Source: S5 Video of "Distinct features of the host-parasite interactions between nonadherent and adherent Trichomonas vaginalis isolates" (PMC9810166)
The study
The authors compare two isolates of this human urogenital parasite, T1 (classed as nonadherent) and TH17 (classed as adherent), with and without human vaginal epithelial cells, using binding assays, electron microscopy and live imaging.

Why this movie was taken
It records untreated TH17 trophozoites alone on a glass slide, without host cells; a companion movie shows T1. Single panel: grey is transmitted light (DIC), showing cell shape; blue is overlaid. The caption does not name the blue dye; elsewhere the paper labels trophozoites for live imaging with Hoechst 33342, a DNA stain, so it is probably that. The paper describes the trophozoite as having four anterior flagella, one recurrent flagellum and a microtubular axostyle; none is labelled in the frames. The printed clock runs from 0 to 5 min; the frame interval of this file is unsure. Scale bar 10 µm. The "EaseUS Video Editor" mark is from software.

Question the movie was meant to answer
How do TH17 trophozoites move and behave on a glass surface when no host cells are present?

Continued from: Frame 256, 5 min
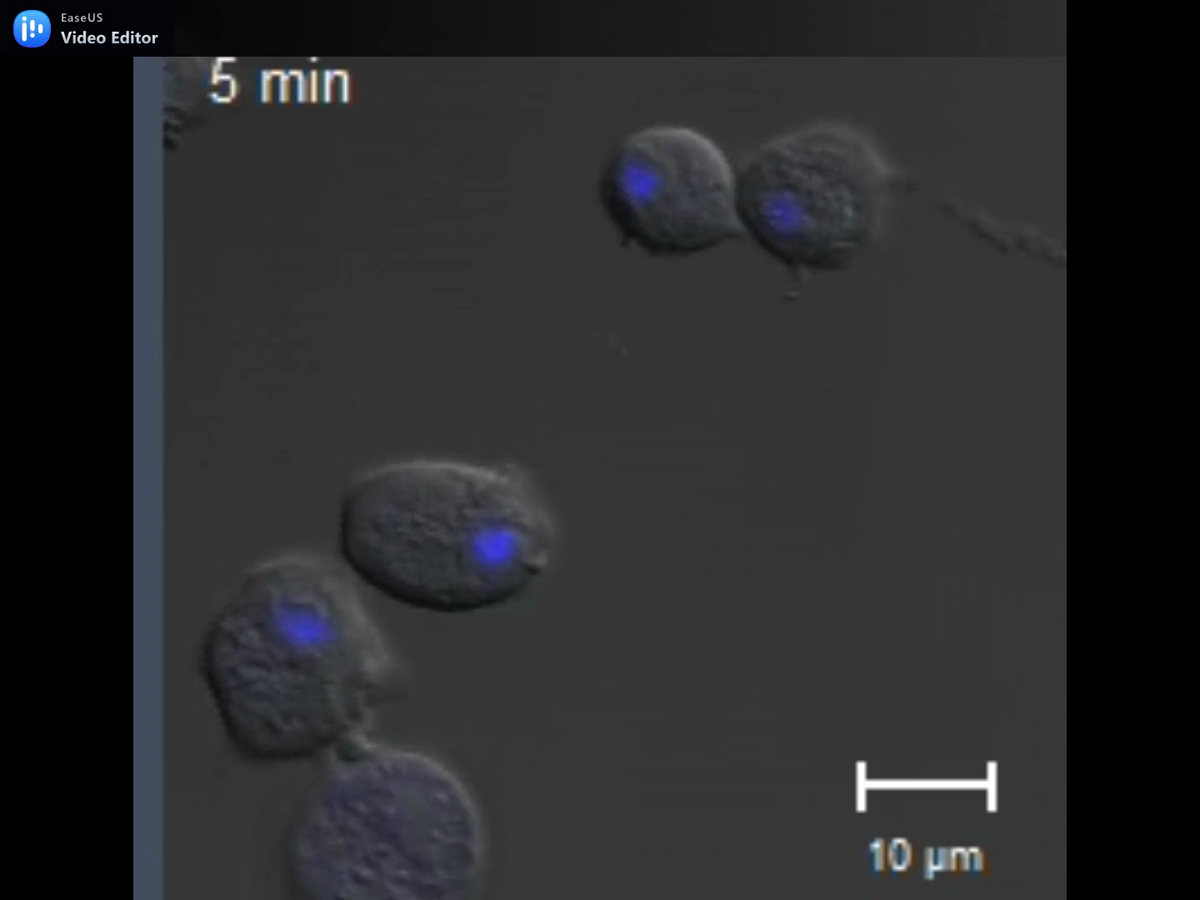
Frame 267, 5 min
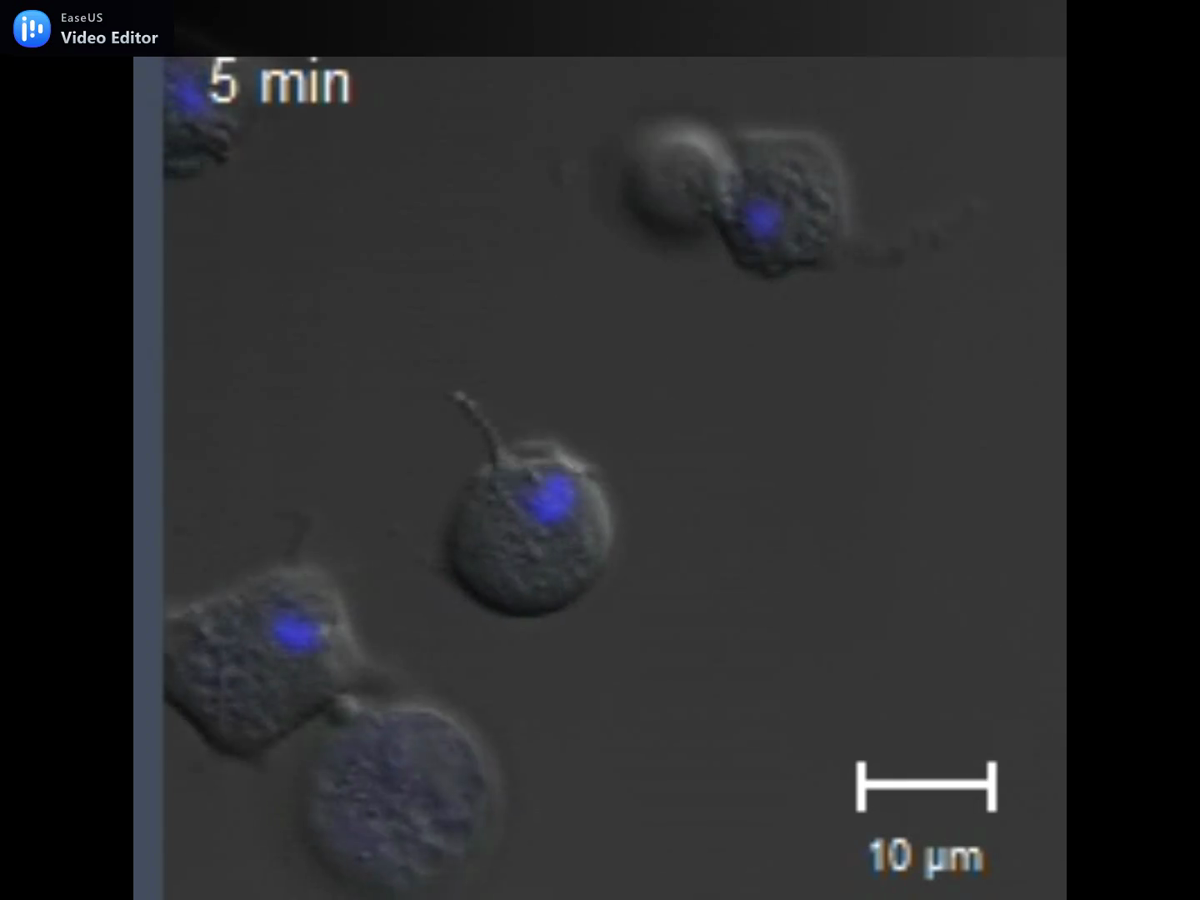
The top TH17 cell's run has stalled, and it now behaves like a loosely held cell pinned to the partner. It rocks within about 2–3 µm as its nucleus shifts and its contact corner repeatedly tents and relaxes, then it tips abruptly out of focus against its neighbour. My earlier steady heading was therefore short-lived; flagellar thrust is probably straining against the adhesive contact. The partner moves only about 2 µm while its flagella beat near its nucleus, and its thin clear margin squares off to roughly 11 µm across, an amoeboid outline on bare glass. Its beaded strand shows a free-looking end, then swings and fades, so it has probably parted from the tethered and small cells, although part may lie out of focus.

The largest cell shortens from about 15 to 12 µm as its rear advances roughly twice as far as its front, leaving a brief rear spike. Rear release and cortical contraction fit this, while its nuclear end and flagella turn again.

The creeping cell becomes angular and spreads sideways without advancing its nucleus. The diffusely stained neighbour follows about 2–3 µm on the intact neck, supporting passive towing.

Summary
TH17 trophozoites on bare glass combine weak, releasable adhesion with beating flagella and a deformable cortex. At 0 min most cells are rounded or broad, and the largest has irregular, sheet-like edges. From 1 min some cells creep with the nucleus, probably marking the anterior, in front. The rear stretches, then recoils, as expected if adhesion gives way and cortical tension, probably actomyosin, draws the body in. The largest cell repeats this cycle to 5 min, turning its nuclear end and flagella before many new headings and passing through oval, angular and tapered forms. The top cell instead turns in place, its centre staying within a few micrometres until about 5 min. Beaded links join several cells. One joins a tethered cell to its partner, and a small cell hangs from it on a thread; it stretches from about 10 µm at 2 min to 25–28 µm at 3 min, with recoils along the way. The partner reaches the field edge, turns and returns at 4 min, probably still trailing that strand, meets the top cell, which runs about 13 µm and stalls, and then flattens into an angular sheet. Late on, a creeping cell appears to tow a round, diffusely stained neighbour by a narrow neck.

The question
The movie answers this largely. Without host cells, TH17 stays motile: creeping cells advance nucleus first at about 0.3–0.6 µm/s, while loosely held cells spin, bob or jump up to about 13 µm between successive images. By the criterion in other work, more than 10 µm across with an irregular or flat outline (PMC10434240), several cells are at least partly amoeboid: the largest at times, the late creeping cell with its thin front edge, and the flattened partner at 5 min. The change is reversible, since the largest cell is round again at 5 min, and most cells keep active flagella. Cells also touch and tether to one another, clearest in the 2 min frames. Few cells are followed; distinct images are about 1.9 s apart by the printed clock, too slow to resolve flagellar beating or the direction of spin; forces and actin are unlabelled; and T1 is not shown here, so no isolate difference can be claimed.

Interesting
1. The beaded links stretch, recoil and restrain cells, so they carry load. They attach at rears, and one cell without a partner at 0 min carries a similar short stem with a granular tip, which favours a projecting axostyle tip with sticky or shed material, or pulled membrane, over a division remnant; no division was seen. Adherent strains also clump and form membrane connections without host cells (PMC10270686). I am confident of the mechanical link, unsure of its nature. Membrane and tubulin dyes, laser cutting, and filming from division onward would test this.

2. The largest cell's nuclear end and flagella often turn before its body elongates along a new heading, suggesting that flagella steer while adhesion and actin drive creeping. I am moderately sure of the sequence, less of the cause. Fast imaging with labelled actin, plus actin inhibitors or flagellar impairment, could separate these roles.

3. The diffusely stained cell, about 13–14 µm across, stays round while being pulled. It may be damaged, with dye spread through it, though dye uptake or focus could differ. My confidence is low to moderate; a membrane-impermeant viability dye and z-stacks would test it.

